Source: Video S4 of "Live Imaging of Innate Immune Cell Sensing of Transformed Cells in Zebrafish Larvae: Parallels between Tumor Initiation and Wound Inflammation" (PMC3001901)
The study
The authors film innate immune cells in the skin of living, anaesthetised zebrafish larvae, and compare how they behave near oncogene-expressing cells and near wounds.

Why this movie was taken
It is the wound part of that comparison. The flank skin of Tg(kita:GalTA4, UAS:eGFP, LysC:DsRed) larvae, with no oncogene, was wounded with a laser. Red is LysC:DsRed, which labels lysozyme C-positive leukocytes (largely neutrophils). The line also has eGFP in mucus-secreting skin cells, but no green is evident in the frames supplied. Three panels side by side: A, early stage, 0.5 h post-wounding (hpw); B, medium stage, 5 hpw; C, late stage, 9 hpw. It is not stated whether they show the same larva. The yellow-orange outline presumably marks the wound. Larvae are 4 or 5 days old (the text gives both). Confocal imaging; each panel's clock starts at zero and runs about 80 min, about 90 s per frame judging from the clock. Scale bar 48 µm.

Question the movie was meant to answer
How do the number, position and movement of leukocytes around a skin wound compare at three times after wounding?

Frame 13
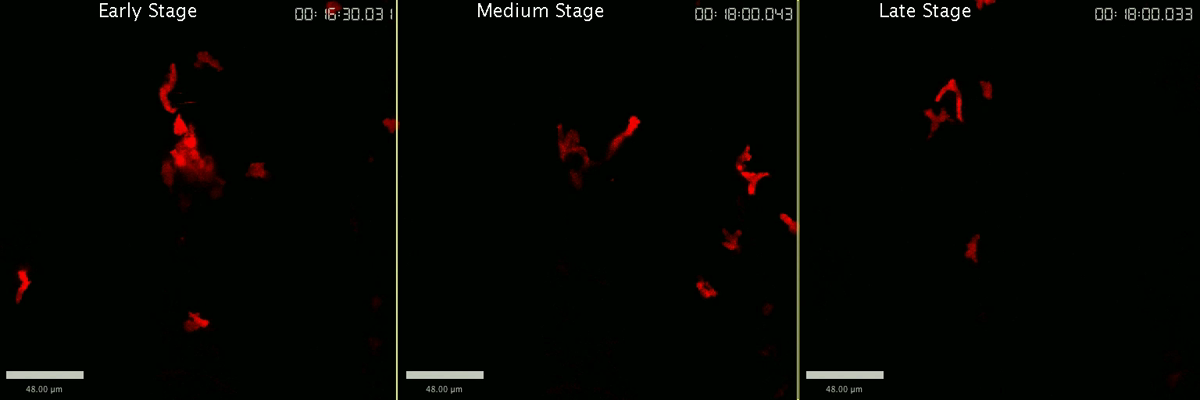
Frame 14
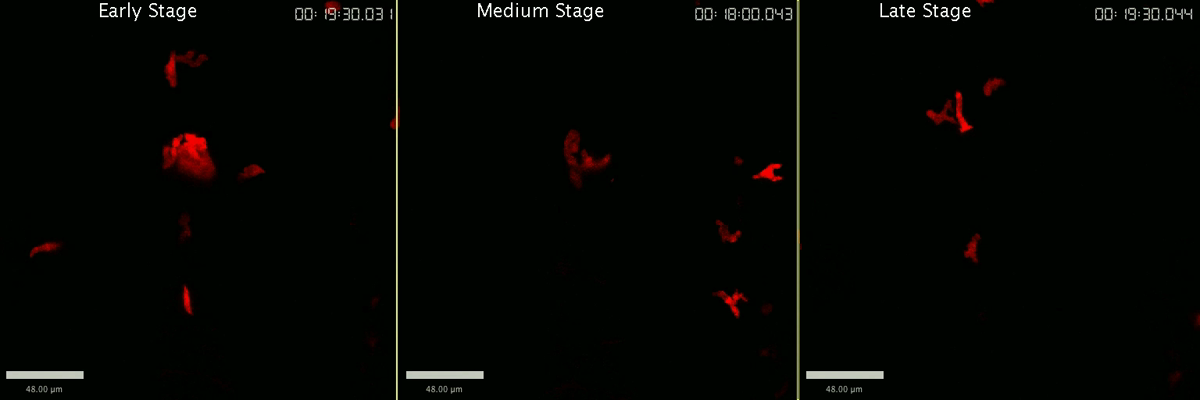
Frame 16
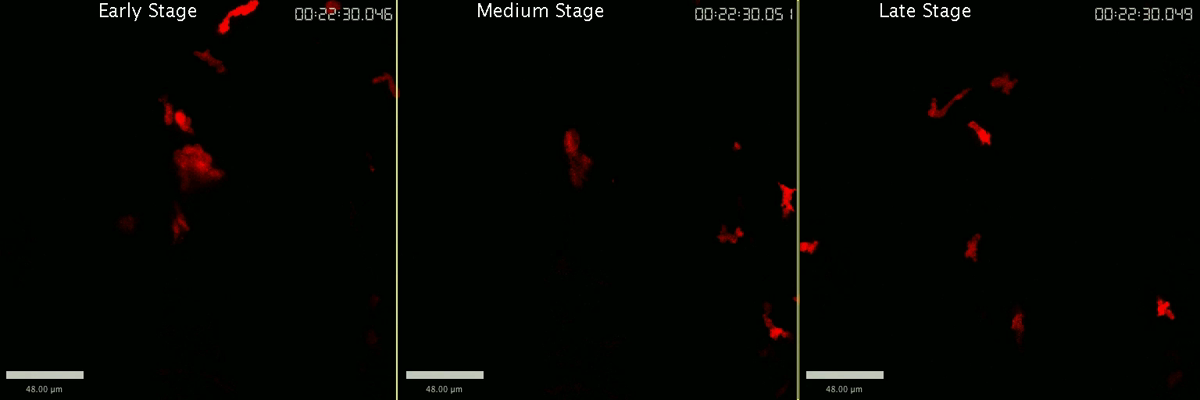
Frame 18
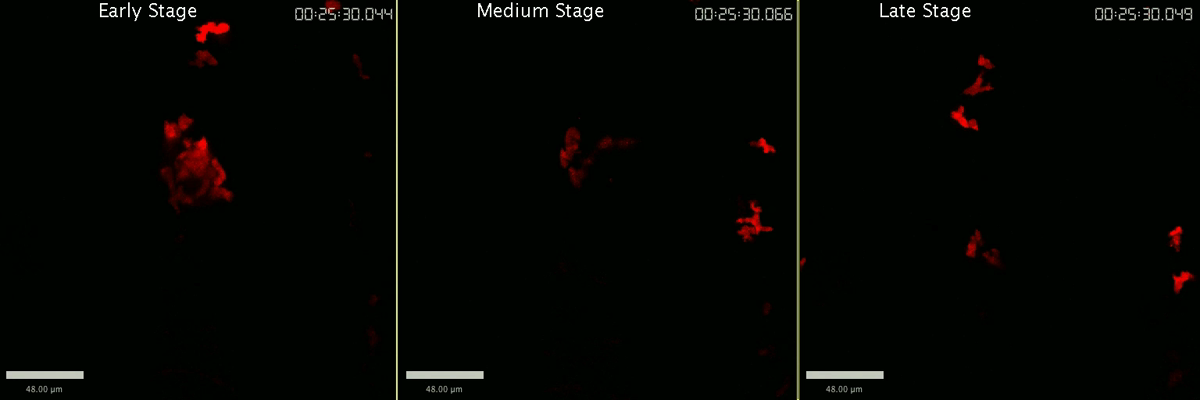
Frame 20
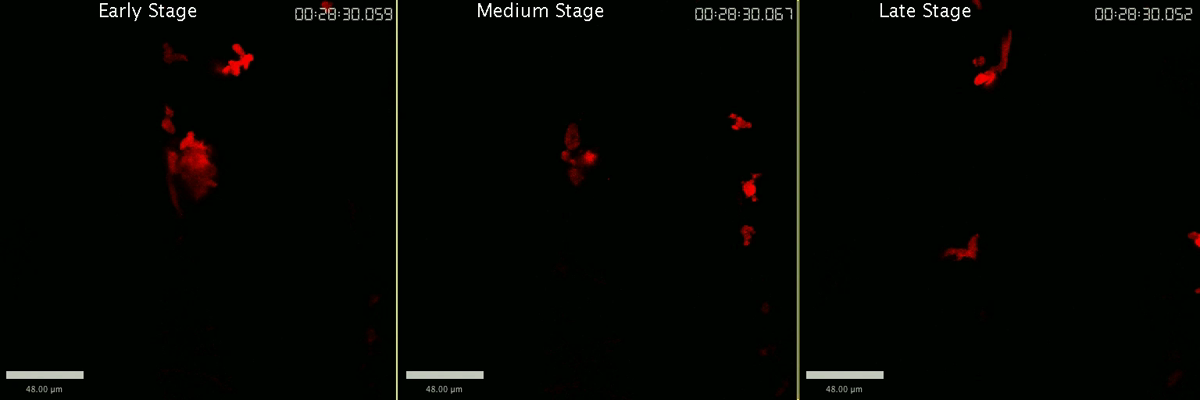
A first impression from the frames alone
Bright motile leukocytes repeatedly contact the same stationary dim residents, then leave. Seen: the dim oval body and the one below it keep almost the same place for the whole movie. Brighter leukocytes are seen against or beside them and then away again at several times: frames 13-14, 18-20 (outstretched cell gone, then a bright rounded body on the group), 36, 41-47 (bright cell over or on the oval, then stepping off) and 51-53 (bright cell touching the oval, then about 30 µm or more away). Inference: the residents may be macrophages, or dying cells being inspected, that act as contact points for neutrophils. Established knowledge: macrophage contact has been reported to precede neutrophil departure from larval zebrafish wounds. Alternatives are a local wound cue at that spot, or overlap at different depths. The notes list visitors and residents separately but do not treat the resident as the thing being visited.

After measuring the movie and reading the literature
Bright immune cell keeps returning to wound edge
Five hours after a skin wound in one fish larva, what is probably a single bright white blood cell comes up against one motionless dim cell at the wound edge four times in about half an hour, but nothing shows that the motionless cell is what draws it.

What cannot be tested comes first: this is a two-dimensional movie with one colour, one 5 h wound, and probably one late visitor. Contact in depth, cell identity and cause are open. The positive controls for my overlap test failed, so its chance comparisons cannot decide the matter.

What is seen: two dim LysC:DsRed bodies stay almost in place. The upper oval, about 16 x 9 µm, shifts about 5 µm, partly with general drift, keeps its brightness and has no green signal. Brighter leukocytes lie against it several times, as the first reader said.

Three corrections follow. The lower body has one bright contact frame in frames 26-54; dim motile cells join it instead. The late visits are most simply one cell: four bouts within 14 µm in frames 32-54, or two to three at other radii. It returned after three bouts and left after one; two of the gaps were clear excursions of 28 µm. The 31 µm step at frame 51 is the weak link. Frames 13-14 and 18-20 may be cells stretching 35-45 µm and recoiling, but cells that truly left show similar thin links, and brightness jumps at frame 13.

Is the oval the thing visited? Visit counts are raised in several tests (P 0.01-0.07), others are not (to P 0.35), and the occupancy peak lies at or just above the oval's edge. Stationary LysC cells also sit near the wounds of S3B and panel C for almost the whole recording, each with one merged bout, so lasting residents recur but repeated visits do not.

The best reading is patrolling in a resolving wound with the oval on the route, about 0.55. Bidirectional motility at larval wounds is known (PMC6856356), and departure has been modelled as diffusion (PMC3413999). Macrophage contact guidance has precedent through a review (PMC7289964); the primary paper was not available. The paper's macrophages are LysC-negative and its LysC-low cells are fast, so the oval matches neither. An arrested or dying neutrophil remains possible (PMC8298094).

The source plots criss-crossing tracks and retention at this wound and low directionality at wounds, and describes tethered return only for oncogenic cells. What is left as new is small: one probable cell passing one immobile cell four times. Z-stacks with neutrophil and macrophage reporters, under 30 s per frame, would settle depth, identity and recoil.

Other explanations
1. Resident as a specific contact point, for example a macrophage guiding departure. For: visitor leaves after the last bout; precedent cited in PMC7289964. Against: 3 of 4 bouts end in return; no marker; the paper's macrophages are LysC-negative and elongated. About 0.13.
2. Arrested or dying neutrophil being inspected, or a late swarm focus. For: rounded, immobile, dim; pioneer neutrophils round up and stop (PMC8298094). Against: no fragmentation, shrinkage or signal loss over the movie; traffic does not build. About 0.14.
3. Overlap at different depths. For: 2D display, oval outline unchanged. Against: visitor shape follows the oval's edge at f35. About 0.11; it could be true of some contacts under any reading.
4. Autofluorescent debris or skin cell. Red-only signal fits LysC:DsRed but does not exclude it. About 0.07.
Separate point, f13-14 and f18-20 (2 events): stretching and recoil, about 0.5, against visitors arriving and leaving; the thin link also occurs when cells truly depart.

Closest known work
Nearest, opened (passages): PMC6856356, Cxcr2-supported bidirectional neutrophil motion and dispersal at larval wounds. Same: repeated movement about the wound. Left as new: only one probable cell passing one immobile LysC-dim cell four times.
PMC3001901 (source, opened in part): same movie; back-and-forth at wounds, and tethered return to V12RAS cells.
PMC7289964 (review, opened, passages): cites Tauzin et al. 2014 for Yrk/p22phox-dependent contact guidance of neutrophils by wound macrophages; the primary paper PMC4259815 was tried and is not in the open collection. Differs: identified macrophages.
PMC8298094 (opened, passages): rounded non-motile pioneer neutrophil as swarm centre; differs in accumulation, early timing, chromatin release.
PMC3413999 (opened, passages): departure best described as diffusion, so revisits are expected.
PMC7604347 (opened, passages): no notable neutrophil-macrophage interaction at a heart lesion.
PMC6746390 (abstract only): neutrophil-macrophage tethering during conidia transfer.

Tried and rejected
Loose-ring contact null: rejected, mostly empty tissue, and its lower threshold of 110 overlaps the oval's own peak. Near-wound and single-track nulls: inconclusive, radius-dependent, one hand-drawn track. Positive controls in S3C and S7B: neither detected known contacts; the first also excluded red over green. Thin link as evidence of tethering: not specific, departing cells show it too. Contact-triggered departure: 1 of 4 bouts. Green bleed and bleaching of residents: none. Repeated frames: successive panel-B images all differ although the printed clock sometimes repeats, so single-frame times are approximate; Methods say 1 frame/min, the clock about 90 s. Third 'resident' in f2-25 is a motile cell.

